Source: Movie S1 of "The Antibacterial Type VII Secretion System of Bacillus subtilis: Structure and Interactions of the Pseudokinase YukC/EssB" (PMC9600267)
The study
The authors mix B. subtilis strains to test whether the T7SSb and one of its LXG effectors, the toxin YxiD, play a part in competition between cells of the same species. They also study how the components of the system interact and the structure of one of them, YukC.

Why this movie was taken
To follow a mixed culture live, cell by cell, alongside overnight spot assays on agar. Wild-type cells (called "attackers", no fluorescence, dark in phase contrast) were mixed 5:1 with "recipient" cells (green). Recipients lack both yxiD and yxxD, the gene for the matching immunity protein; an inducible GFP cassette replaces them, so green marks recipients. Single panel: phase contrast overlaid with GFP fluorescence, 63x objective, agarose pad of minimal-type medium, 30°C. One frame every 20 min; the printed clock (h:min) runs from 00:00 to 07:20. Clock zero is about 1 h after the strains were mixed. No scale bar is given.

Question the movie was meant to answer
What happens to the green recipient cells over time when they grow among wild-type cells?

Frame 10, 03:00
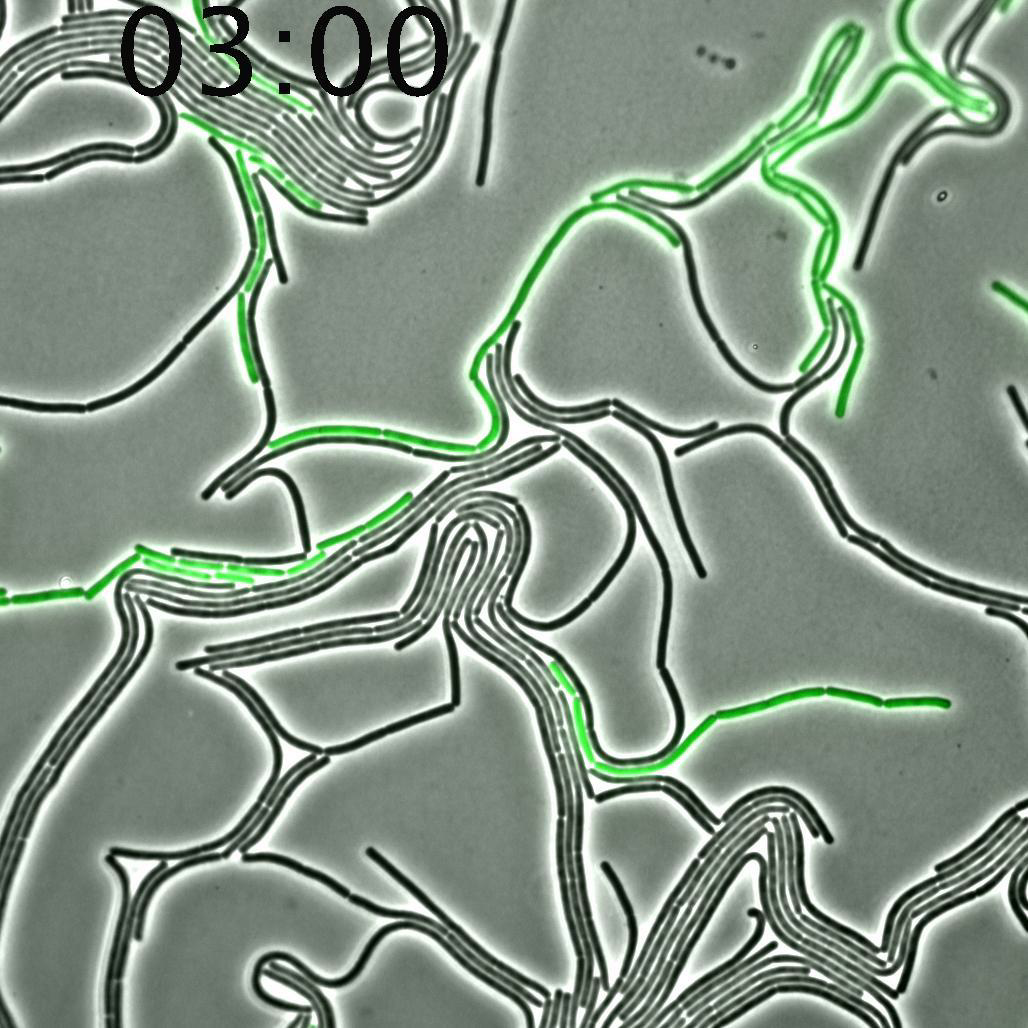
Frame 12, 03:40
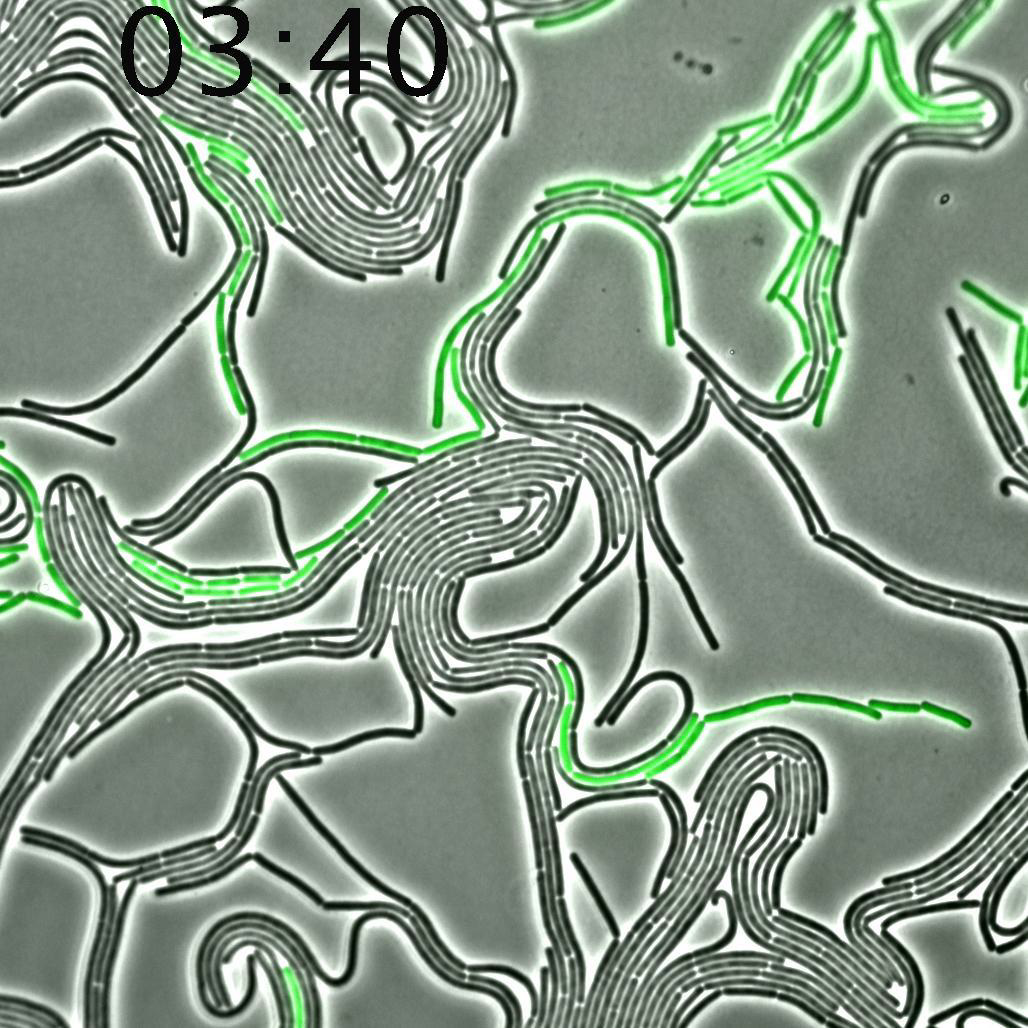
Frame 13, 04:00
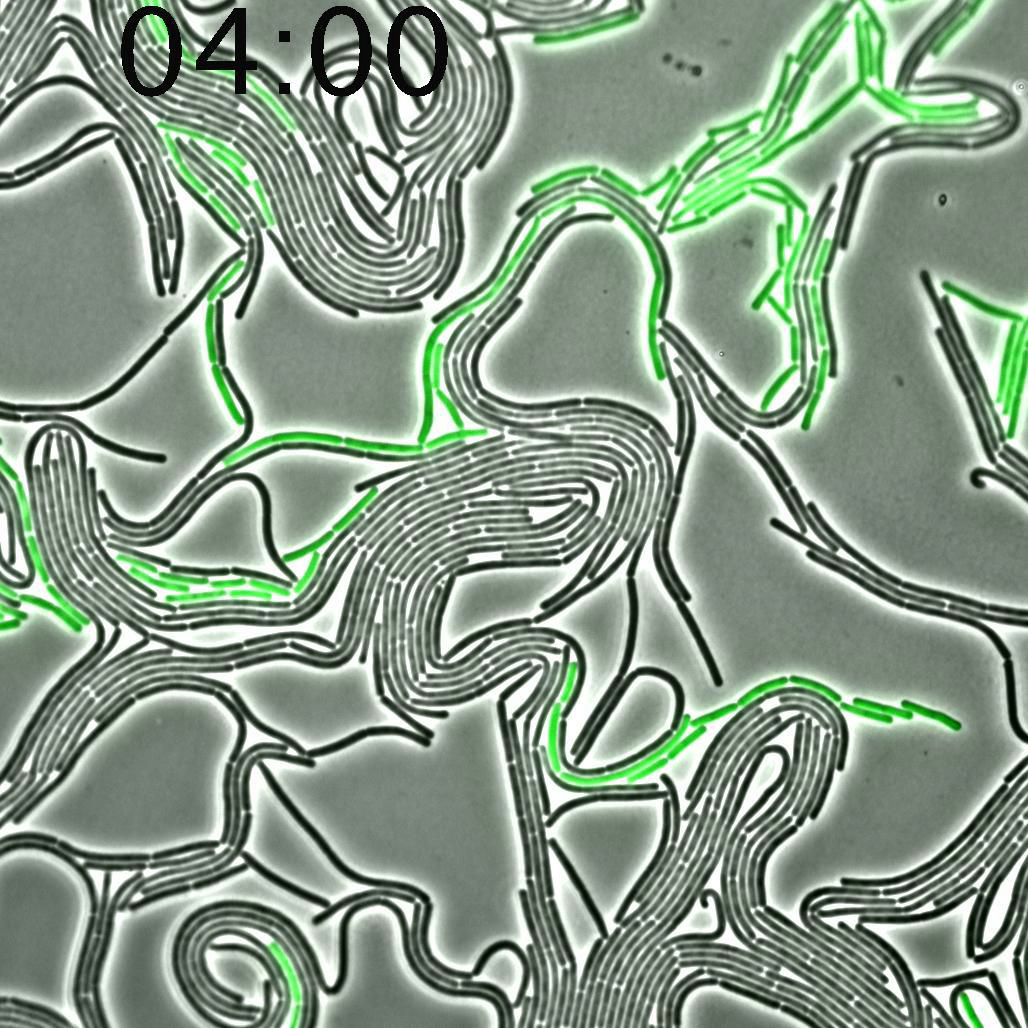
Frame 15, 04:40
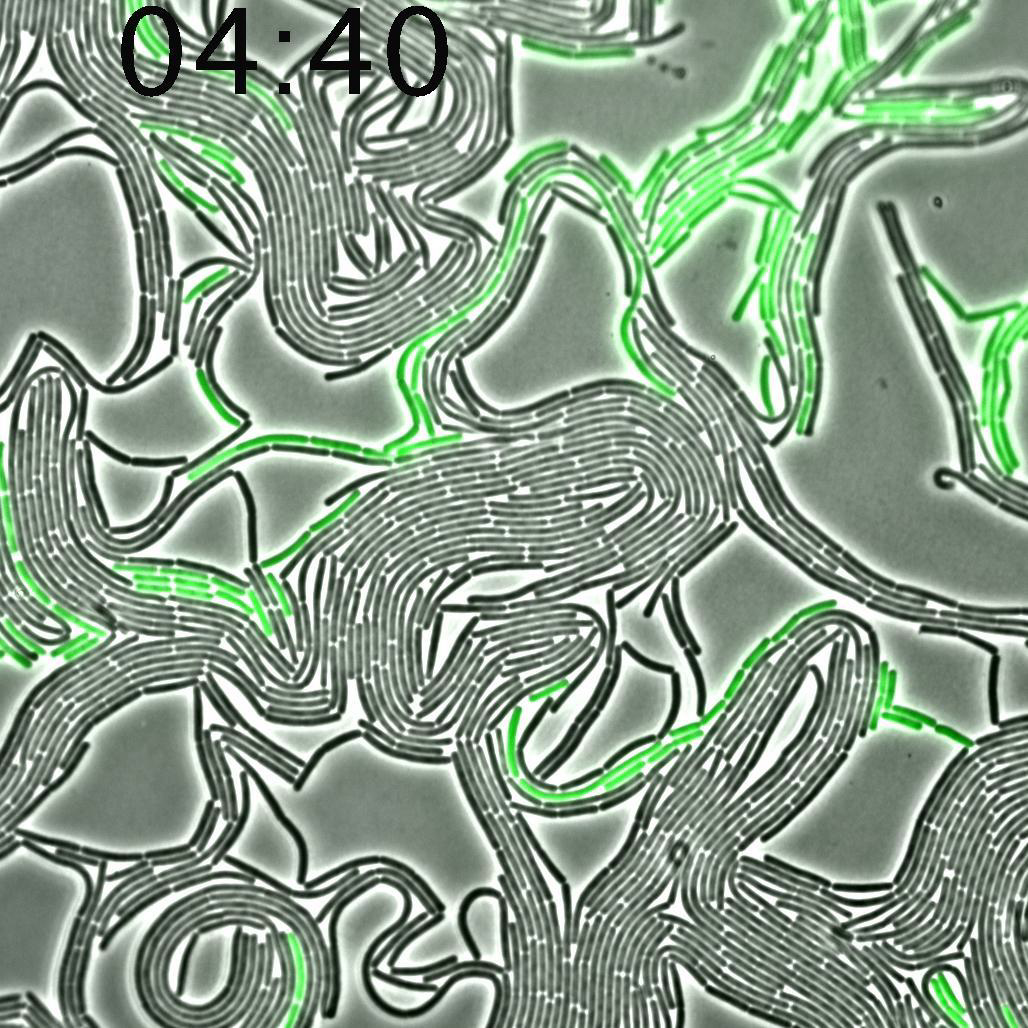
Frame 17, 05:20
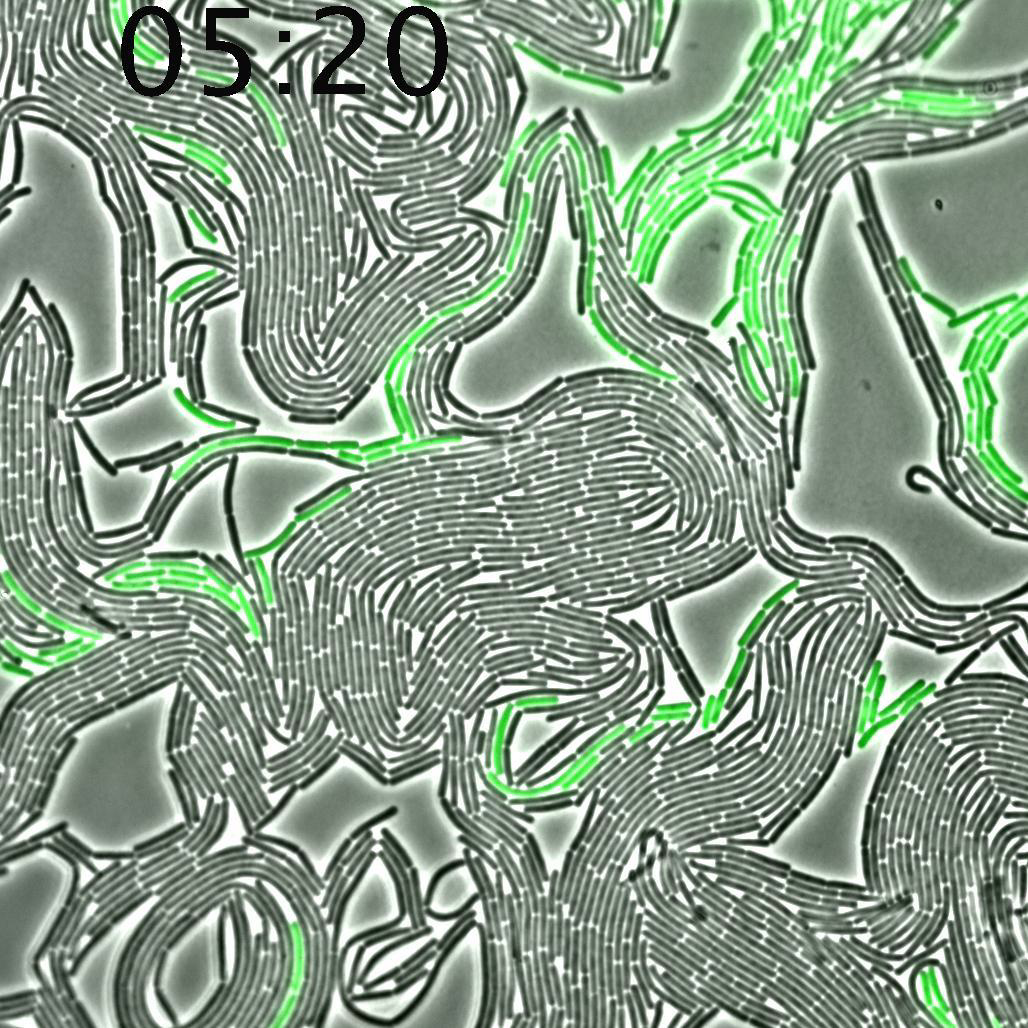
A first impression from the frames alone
Recipients interleaved with a few attackers survive to the end, so side contact is not sufficient to kill. Seen: attacker rods wedge between the recipient arms around 03:00 and stay as alternating rows. GFP-bearing rods in this bundle remain to 07:20, more than four hours later, while recipients in thin rows among many attackers disappear. Inference: outcome may depend on the number of attacker neighbours, on access to open agar or nutrients, or on the physiological state of attackers in that spot. The cavity beside this bundle separates it from fully buried rows. Individual identities are not tracked across the whole interval, so replenishment by kin growth could mask losses.

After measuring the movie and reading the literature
Sandwiched recipients stall, then vanish one by one
Toxin-sensitive Bacillus cells lying between attackers were not spared: in one row all five stopped growing and then vanished one at a time while the attackers beside them kept growing, and one further stalled cell was still intact when the movie ended.

The tests that would settle cause are missing: no attacker lacking only YxiD, no viability dye and no second wild-type movie. The field-wide test for kin protection failed, because the control gave a similar gradient.

The first reader saw recipient and attacker rods alternating beside the cavity of the upper-right cluster and concluded that recipients touching a few attackers survive. The arrangement is real. Two attacker tips push between two recipient arms at 03:00, alternating rows follow, and some green rods remain at 07:20.

Following individual rods changes the conclusion. Of six recipients followed with attackers on both sides, five were lost and one, L1, was intact at the end. The five form the outer row and disappear one at a time between 04:40 and 07:20, leaving pale rod-shaped remnants at the three slots measured. Much of the remaining green is a kin-backed column, whose turnover was not tracked.

None of the six showed sustained growth once sandwiched. The outer row's elongation fell from 16% to 1% per 20 min between 03:00 and 04:40, and its rods then kept constant length until lost. L1 stayed at 54-60 px from 04:00 on; it was already slow before two-sided contact. The one attacker file traced beside the row kept adding about 20% per 20 min. Four rods or stretches at a second site were also flat, but over only two or three frames and partly touching kin. In the ΔyukC control, the one lineage traced beside attackers grew from 47 to 131 px in 80 min and divided.

One measurement pulls the other way. A recipient lineage on open agar grew 2.2-fold but slowed from 29% to 4% per 20 min. Its tip had met attackers by then, so a general late slowdown is not fully excluded.

The best reading is slow intoxication: growth stalls, then most cells are lost after a variable delay. The stall, the losses and the control's growth are seen; YxiD as cause, irreversible poisoning and lysis of every lost rod are inferred. Agar access is a poor explanation of who survived, since the lost row lay near open agar and buried L1 persisted.

The source paper already reports sequential lysis and surviving patches, and Fig. 1C shows a late lone survivor. PMC8321402 reports that induced LXG toxins stop growth without rapid lysis, that clusters are protected, and that prolonged contact is probably needed. What is left is a modest single-cell case of that expected behaviour under natural delivery.

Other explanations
1. Few attacker neighbours spare the recipient (first reader; about 10%). For: L1 persists, and kin-backed rods persist. Against: 5 of 6 sandwiched rods lost and L1 not growing.
2. Open agar or nutrients decide outcome (about 10%, for survival or for arrest). For: the open-agar recipient grew 2.2-fold. Against: row R lay one attacker file from open agar and was lost while buried L1 persisted; the adjacent attacker file kept growing. Agar distance gave no consistent pixel-loss trend.
3. General late slowdown or crowding rather than toxin (about 10%). For: the open-agar recipient fell from +29% to +4% per 20 min, though it had also met attackers. Against: the attacker file held +19-20%, and row R was at +1% by frame 15 when the open-agar lineage was at +16%.
4. Dividing kin replace losses. Possible in the kin-backed column, which was not lineage-tracked; not so for row R or L1, which kept constant lengths.
5. Bleaching or focus (under 5%). Against: single rods go dark between bright neighbours, with pale remnants in place.

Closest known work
PMC8321402 (opened, passages), nearest. Same: B. subtilis LXG toxins including YxiD; induced toxins stop growth at once without rapid lysis; clusters gain herd protection; prolonged contact suggested. Differs: toxin induced inside the cell, and colony or flow-cytometry competitions in NCIB3610 biofilms. Left as new: growth stall followed by delayed loss seen in individual recipients beside natural attackers, in 5 rods.
PMC9600267 (source, opened): sequential lysis and surviving patches; no growth measurement found.
PMC7274471 (search abstract only): modelled corpse barriers against type VI attack.
PMC11942605 (search abstract only): LXG contact-dependent inhibition in B. velezensis; not opened, so single-cell timing there is unknown.

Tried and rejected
Pixel-loss against local kin fraction with optical flow: wild-type movie 17, 14, 9, 10, 1% from low to high kin fraction; ΔyukC control 9, 28 (873 px only), 6, 6, 0.6%. The control has a similar gradient, so registration and edge error are not excluded and the test is not used. Agar distance: no consistent trend. Whole-frame dark area: threshold fails on Movie S2 and late Movie S1 frames. Global drift: steady shifts of about 4-11 px per frame, possibly including growth, so rods were followed by eye. Fixed-box green areas are affected by cells moving across the box and by halo, and are only supportive. Added at the check: open-agar recipient, control lineage and second-site rods; the first also slows late, and the explanation's probability was lowered for it. All lengths are hand-traced at 20-min sampling without blinding.

